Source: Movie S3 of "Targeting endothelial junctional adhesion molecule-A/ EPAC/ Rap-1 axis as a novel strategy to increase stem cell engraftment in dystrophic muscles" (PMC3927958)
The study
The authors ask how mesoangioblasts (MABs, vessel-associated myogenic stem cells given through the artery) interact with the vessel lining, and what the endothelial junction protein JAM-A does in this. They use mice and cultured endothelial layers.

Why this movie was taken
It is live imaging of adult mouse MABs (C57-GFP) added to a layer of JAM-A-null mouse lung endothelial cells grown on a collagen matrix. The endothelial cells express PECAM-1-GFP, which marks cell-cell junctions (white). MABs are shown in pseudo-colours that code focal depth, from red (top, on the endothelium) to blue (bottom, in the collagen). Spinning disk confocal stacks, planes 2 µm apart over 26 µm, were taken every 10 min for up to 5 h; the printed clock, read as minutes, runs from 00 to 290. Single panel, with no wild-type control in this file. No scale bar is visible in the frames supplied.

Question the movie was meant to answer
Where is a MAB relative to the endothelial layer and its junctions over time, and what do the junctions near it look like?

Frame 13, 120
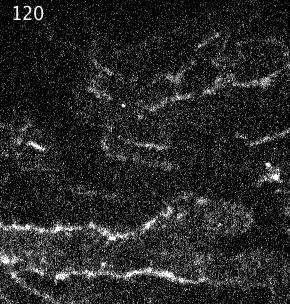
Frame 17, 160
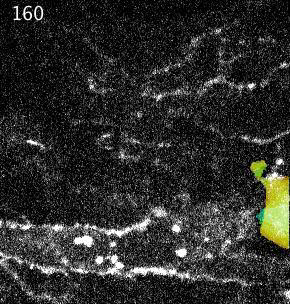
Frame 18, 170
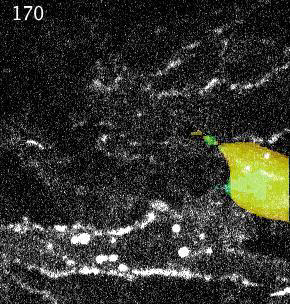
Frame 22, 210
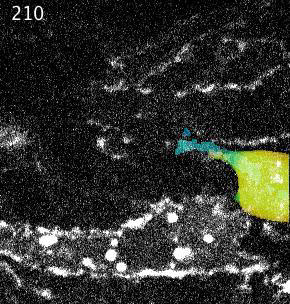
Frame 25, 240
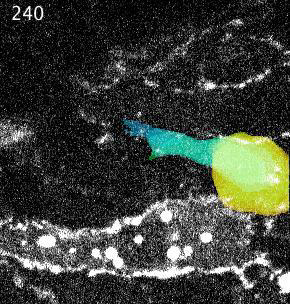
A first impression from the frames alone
One endothelial cell fills with large, nearly stationary GFP puncta, its diffuse signal rises and its edges become brighter and calmer. Frames: one or two small spots are present around 120-130, several by 140, before the MAB body is in view. Many persist near the same places to 290 and stop at this cell's borders. Over the same period its diffuse PECAM-1-GFP rises, its two long borders brighten and straighten, and the swinging peak seen at 80-90 does not return. Neighbours change much less. Established: PECAM-1 traffics between borders and internal membrane. Inference: this cell may be raising reporter expression or rerouting PECAM-1 into large, slow late endosomes or lysosomes while its junctions become quieter. A response to a MAB outside the field is possible, but timing alone does not show it. Overexpression, GFP aggregates, stress or debris are simpler alternatives.

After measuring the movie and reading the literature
One vessel-lining cell fills with bright blobs
In one endothelial cell in one movie of a layer lacking JAM-A, bright round GFP blobs appear over about an hour and enlarge while the whole cell brightens, most simply because tagged PECAM-1 is building up in internal compartments or aggregates, which was not tested.

This is one cell in one movie, and the tests that would name the compartment or the cause (native PECAM-1 antibody, a lysosome marker, raw z stack, an equal cell without MABs) cannot be run on the files supplied.

The layer is made of JAM-A-null endothelial cells carrying PECAM-1-AcGFP, and most show thin, moving junctions. The long cell at the bottom does something different. Up to clock 120 it has two borders, a faint interior and at most one faint spot. At 130 four small spots are clear, and over the next hour they become about ten large ones. A detector for compact saturated discs gives 0-1 objects up to frame 14, then 2, 3, 5, 7, 7 and 11 at frames 15-20 and 8-14 afterwards. Looser detectors show the same direction with a noisier baseline. The spots are real.

The cell also brightens. Its diffuse signal, measured to avoid puncta, more than doubles while the two neighbour areas sampled gain a few grey levels and background does not rise. Both borders brighten to saturation. A global change in display gain cannot do this.

Two details of the first reading need correction. The puncta are not inert: they shift by about a micron per frame, and two pairs touch and then appear as one round body. This may be merging, or overlap in projection; the one signal comparison possible did not show conserved content. And calming does not follow the puncta: the lower border was already steady from about frame 6, and the upper trace failed late.

The cells were infected twice with a lentiviral PECAM-1-AcGFP vector and selected, so uneven expression is plausible. The simplest account is that one cell builds up the fusion protein and stores it in enlarged endosomes, lysosomes or aggregates. Aggregation and lysosomal artefacts of fluorescent tags are known, and junction-protein vesicles have been filmed in endothelium. Stress from imaging is the main rival. Uptake of MAB-derived GFP is possible, but the first spots lie about 40 um from the first visible MAB edge. A response to the MAB rests on timing only.

The MAB-free movie S2 has no such cell in either genotype, but one large round body persists in its JAM-A-null half for about two hours. Expression is unmatched, so absence there does not implicate the MAB. Movie S1 uses another label.

Fig 5C prints the puncta at 180-300 min without marking them, and the passages examined do not mention them. The result is a description of one odd cell, chiefly a caution about the reporter.

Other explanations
1. Stress or early injury of one cell under repeated illumination, with reduced turnover: about 18%. For: onset after 2 h of imaging. Against: neighbour areas under the same light stay nearly flat; the cell keeps its outline and nuclear shadow to 290 min. No MAB-free time course of an equal cell.
2. GFP material taken up from MABs (both cell types carry GFP): about 8%. For: MABs present from time 0 by design. Against: first spots at x about 68-119 when visible MAB colour is at x about 285 (about 40 um away), and whole-cell and border brightening is not explained. MABs outside the field cannot be excluded.
3. Junctional vesicles taken from neighbours (trans-endocytosis, PMC3946293): about 4%. Against: the neighbours sampled are dimmer than this cell.
4. Cell moving into better focus: about 4%. Against: maximum projection of a 26 um stack; new discrete bodies that grow.
5. Display gain, bleaching or splice: about 1%; background 17 to 16.
6. Response to the MAB or to missing JAM-A: about 5%; timing only, 1 cell.

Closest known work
Nearest: PMC3946293 (opened, passages): live spinning-disk imaging of endothelial cells with fluorescent VE-cadherin; junction-protein vesicles accumulate in cells, derived from the neighbour, about 15-20% with Rab5, and the authors discuss GFP loss in acid compartments (pKa 5.8). Same: GFP-tagged junction protein in internal bodies on time-lapse. Left as new: PECAM-1 reporter, one cell brightening as a whole with micron-sized growing bodies, not linked to transfer.
PMC6510885 (opened, passages): CMTM4 over-expression increases endocytic vesicles and VE-cadherin internalisation. Differs: driven by CMTM4, not PECAM-1.
PMC3931630 (opened, passages): fluorescent tags in lysosomes, acid quenching, aggregation of GFP-like proteins when highly expressed. Same: artefact class. Differs: NPC2-mCherry, no endothelium.
PMC3664183 (abstract only): VAP-1-GFP mostly punctate in liver endothelial cells.
None of the 9 searches returned a description of PECAM-1-GFP puncta growing in one cell; this is a limited search of titles and abstracts.

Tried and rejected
Generic blob detectors and a prominence score also fire on beaded junctions and give a weaker onset; the disc opening was adopted after them because its baseline was clean, so the choice was made knowing the result by eye. Upper-border motion after about frame 20 rejected as tracking failure. Ring profile sought: filled in most puncta, weak dip in one or two noisy ones, saturated late, no verdict. Conservation of signal on merging: saturated, one comparison fell 26.6 to 17.3. Area versus diffuse signal: Spearman 0.88, little weight because both rise with time. Background flat; frame-to-frame drift mostly under 2 px.

